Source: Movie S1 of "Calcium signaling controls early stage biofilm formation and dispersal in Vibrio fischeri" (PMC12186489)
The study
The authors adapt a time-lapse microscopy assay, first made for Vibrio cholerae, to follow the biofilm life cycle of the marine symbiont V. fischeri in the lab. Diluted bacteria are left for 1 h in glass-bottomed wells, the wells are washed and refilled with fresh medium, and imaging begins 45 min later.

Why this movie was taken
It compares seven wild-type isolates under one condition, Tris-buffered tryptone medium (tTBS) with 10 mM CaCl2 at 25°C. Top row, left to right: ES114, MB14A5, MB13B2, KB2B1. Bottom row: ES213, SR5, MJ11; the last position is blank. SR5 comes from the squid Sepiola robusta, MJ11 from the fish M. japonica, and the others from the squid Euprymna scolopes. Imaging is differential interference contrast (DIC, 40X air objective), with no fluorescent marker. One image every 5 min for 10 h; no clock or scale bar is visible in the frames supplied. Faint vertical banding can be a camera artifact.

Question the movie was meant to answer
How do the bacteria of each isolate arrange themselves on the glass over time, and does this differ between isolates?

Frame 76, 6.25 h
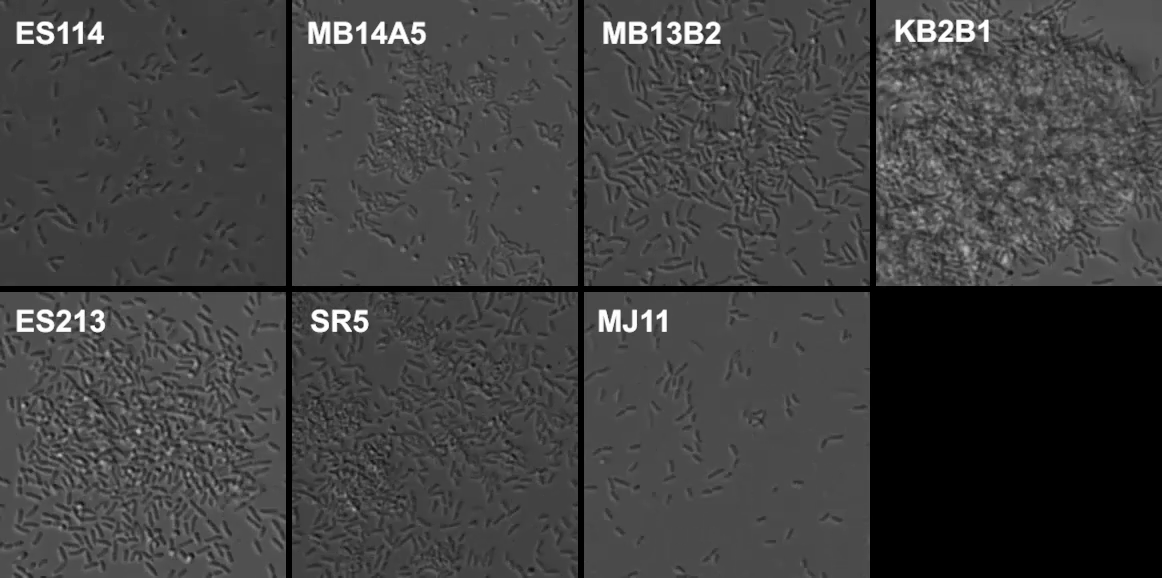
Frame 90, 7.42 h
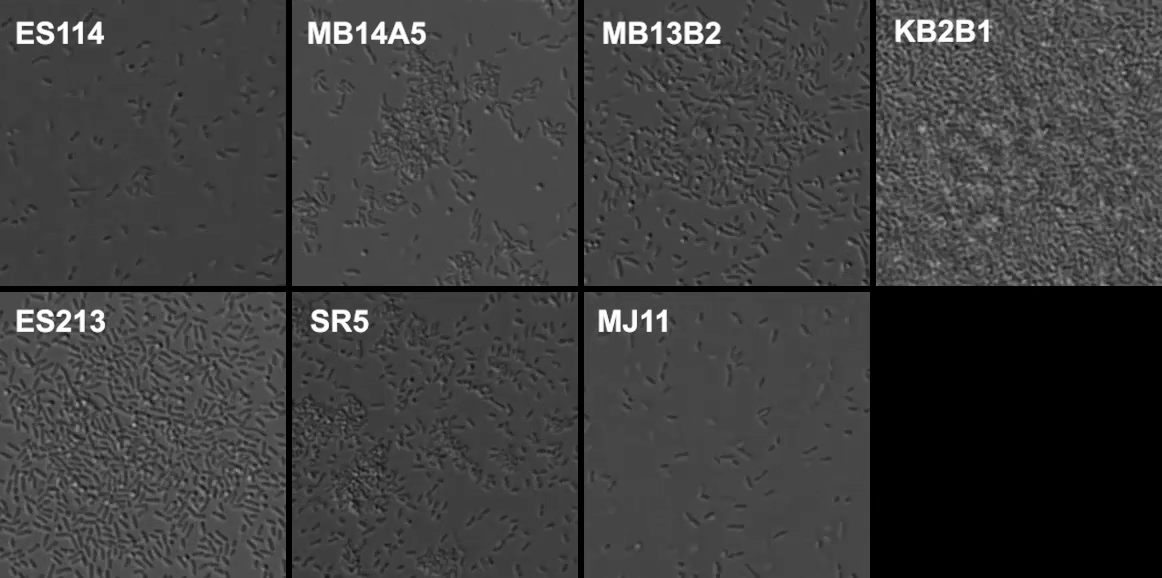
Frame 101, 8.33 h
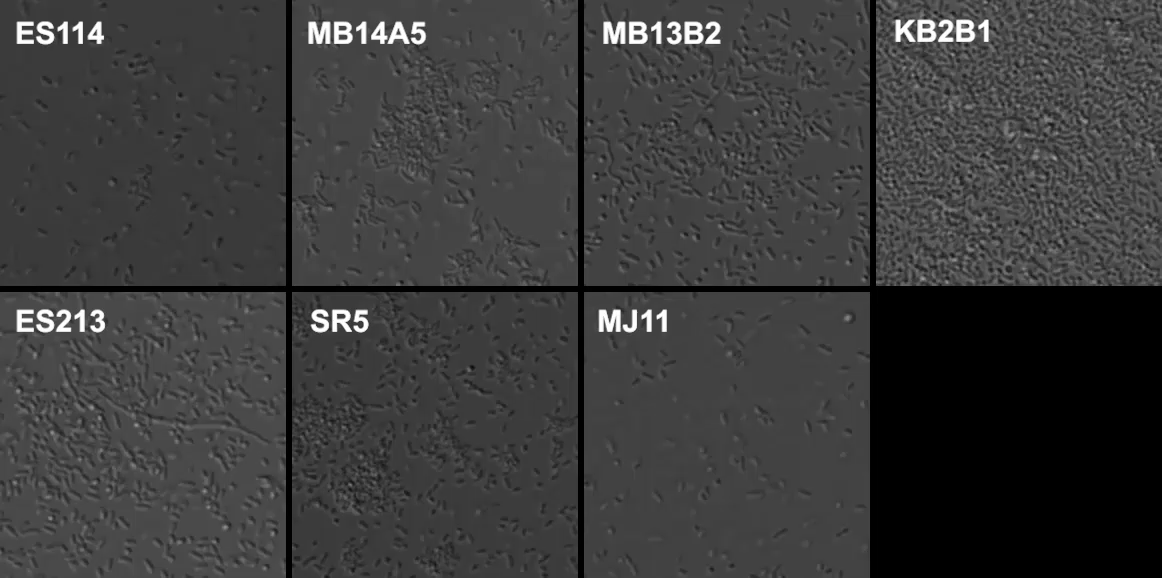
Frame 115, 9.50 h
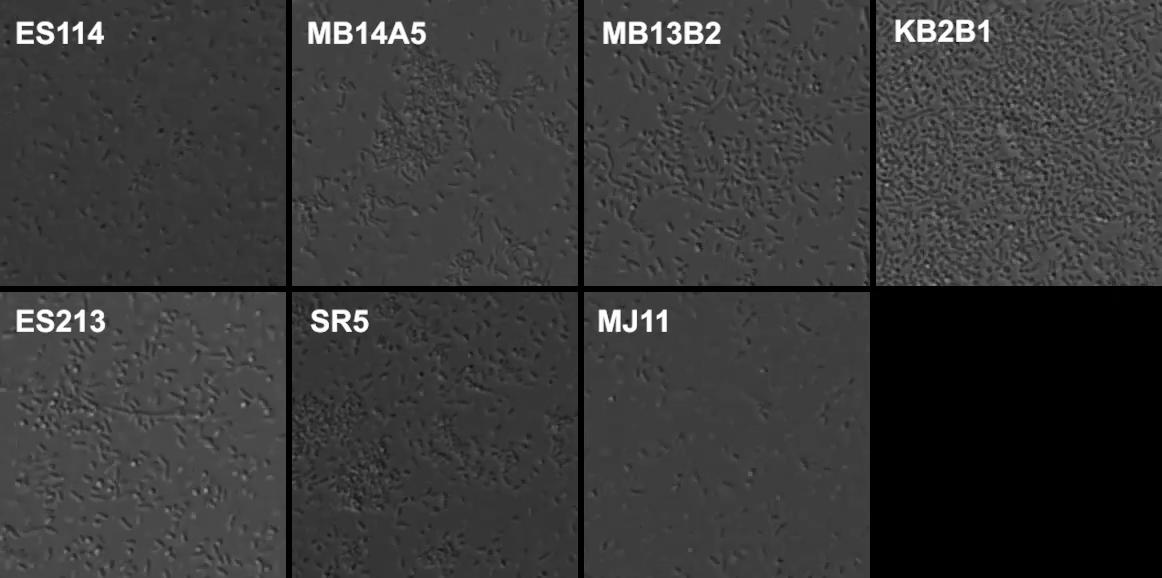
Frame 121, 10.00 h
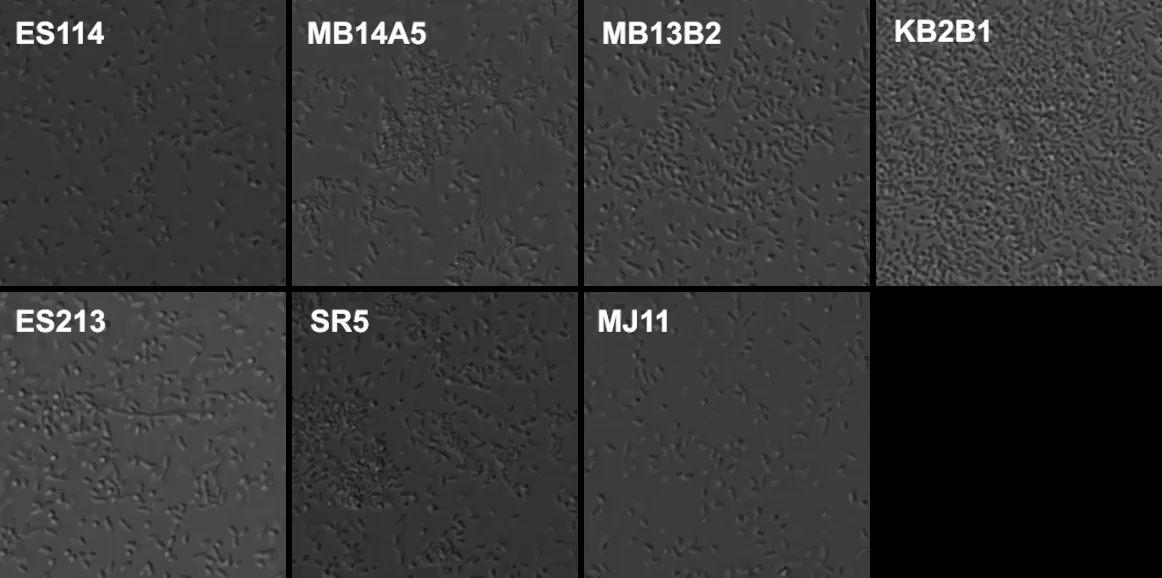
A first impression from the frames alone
Last to arrive, first to leave: gaps in the KB2B1 layer open where the glass was covered latest. Seen: at 6.00-6.25 h the glass beyond this margin is nearly bare. Rods fill it by about 6.83-7.4 h. In the close-ups the first clear gaps in the basal layer appear in about the same zone from about 8.5 h and persist or widen to 10.00 h, while the area under the former mound stays closely packed. Inference: hold on the glass may depend on how long a cell or lineage has been attached, or on adhesin or matrix left by the old colony, rather than on a state shared by the whole layer. Alternatives: the margin was always less dense, or upper-layer cells keep refilling the centre. The notes mention marginal gaps but do not link them to settlement history.

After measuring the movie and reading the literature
Gaps open where bacteria covered glass last
In the one field available, after a mound of squid-symbiont bacteria flattened into a sheet, 10 of 17 lasting bare patches opened on glass covered late, but this is explained about as well by being outside the old mound, and cells there stayed put about as long as cells under it.

The tests that the mechanism needs came out against it or cannot be run. Replicate KB2B1 fields and labelled late settlers are not available. Settlement time has no significant effect once the old mound's edge is accounted for (partial rho 0.14-0.25, p 0.05-0.18), and cells on late ground do not clearly leave sooner.

What is seen: KB2B1 builds a tall mound that fuses with a neighbour at lower left and flattens between about 6.5 and 8 h into a sheet covering the field. The sheet then opens mostly where the glass was covered last. In this one field, 10 of 17 lasting gaps lie on ground covered after frame 60, which is about 30% of the field; 7 do not, one at the founder site. Ground first covered after 6 h goes from 1.5% bare at 8.1-8.3 h to 4.2% at 8.4-8.75 h and 9.6% at the end; ground covered before about 3.7 h stays near 1%. The correlation exceeds shifted and rotated maps and survives matching for starting density.

What was inferred: that recent settlers hold less well. 'Last to arrive' here describes a place, not a cell. Patches around cells are kept for 30 min about equally in all zones (0.33-0.34 at 8 h; 0.47 to 0.41 when gaps start, the reader's direction but small; no trend later). The same measure separates colony from surround in MB14A5 (0.71 vs 0.63) but not in KB2B1 (0.445 vs 0.423). Because only a few percent of the area opens, a small difference in loss could be missed.

The simplest account is outside-in thinning around the old mound, which stood over the centre longest. Distance to its edge predicts gaps as well as settlement time does, and neither adds significantly to the other; they are nearly one variable (0.85-0.98). Crowding or refilling from the mound is an inference and was not measured. A deposited imprint is not excluded.

Elsewhere, a related footprint, old colony ground better covered late, occurs in 10 of 16 panels tested and is not significant in 6, including ES213, MJ11 and several ES114 panels. This is not a repeat of the KB2B1 gaps.

The source reports KB2B1 dispersal at 6-8 h and residual attached areas in the lapG experiment (Figs 3, S3). Fig 1 stops at 8 h, before the gaps. The nearest published result is V. cholerae dispersal, beginning at the periphery and leaving cells enriched in the core (PMC11627390). What remains new is one field of another species, with the settlement-memory mechanism unsupported.

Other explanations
1. Adhesin or matrix left by the old colony makes that ground stickier (about 13%). For: it would follow the mound's edge, as the gaps do; footprints in 10 of 16 other panels. Against: similar patch persistence in KB2B1; 6 of 16 panels keep no significant footprint; matrix not imaged. 
2. Hold increases with time or lineage on the glass (about 7%). For: spatial order only. Against: similar persistence across zones, no significant effect beyond mound edge. Place of coverage is not age of cell: only about 0.33-0.6 of patches match after 30 min, and cells also arrive from outside the crop. A few percent difference in loss rate would be below resolution.
3. Margin always sparser (contributor, not enough alone): baseline density slightly lower, but the pattern survives matching. 
4. Imaging artefact (under 5%): label masked, tile edge excluded, cut scaled per frame, gaps visible by eye.

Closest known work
Nearest: PMC11627390 (opened passages): V. cholerae dispersal starts at the biofilm periphery, about 25% of cells never leave, remaining cells enriched in the core (N = 5 biofilms). Same: outside-in loss with core retention. Left as new: only that a similar order is seen in a flattened basal sheet of one V. fischeri KB2B1 field. 
PMC7042694 (opened passages): P. aeruginosa families tracked for surface residence; PAO1 lineages commit quickly with EPS helping neighbours, PA14 progeny keep a surface memory. Same idea as the proposed mechanism; differs in being early attachment with real lineages. 
PMC12186489 (source, opened): residual attached areas, no history map. 
PMC8273514 (opened passages): KB2B1 has about twofold higher c-di-GMP reporter than ES114; no dispersal map. 
PMC9851616 (abstract only): Caulobacter newborn cells kept from joining a biofilm by eDNA.

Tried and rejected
A fixed texture cut gave the same direction but is biased by falling contrast, so a cut relative to each frame's median was used. Local frame-to-frame correlation showed no clear zone difference but mixes cells with gaps, so cell-centred patch matching with a displaced-chance control replaced it. Simple radius was a poor stand-in for the mound; with it settlement time seemed to have its own effect (0.41-0.43), and with the mound's real edge that effect was no longer significant. Coverage cuts of 4, 5 and 7 agreed. Footprint p values are from shifted masks in single fields, uncorrected. Literature searches found no paper mapping settlement time against loss time, within titles and abstracts of open PubMed Central.

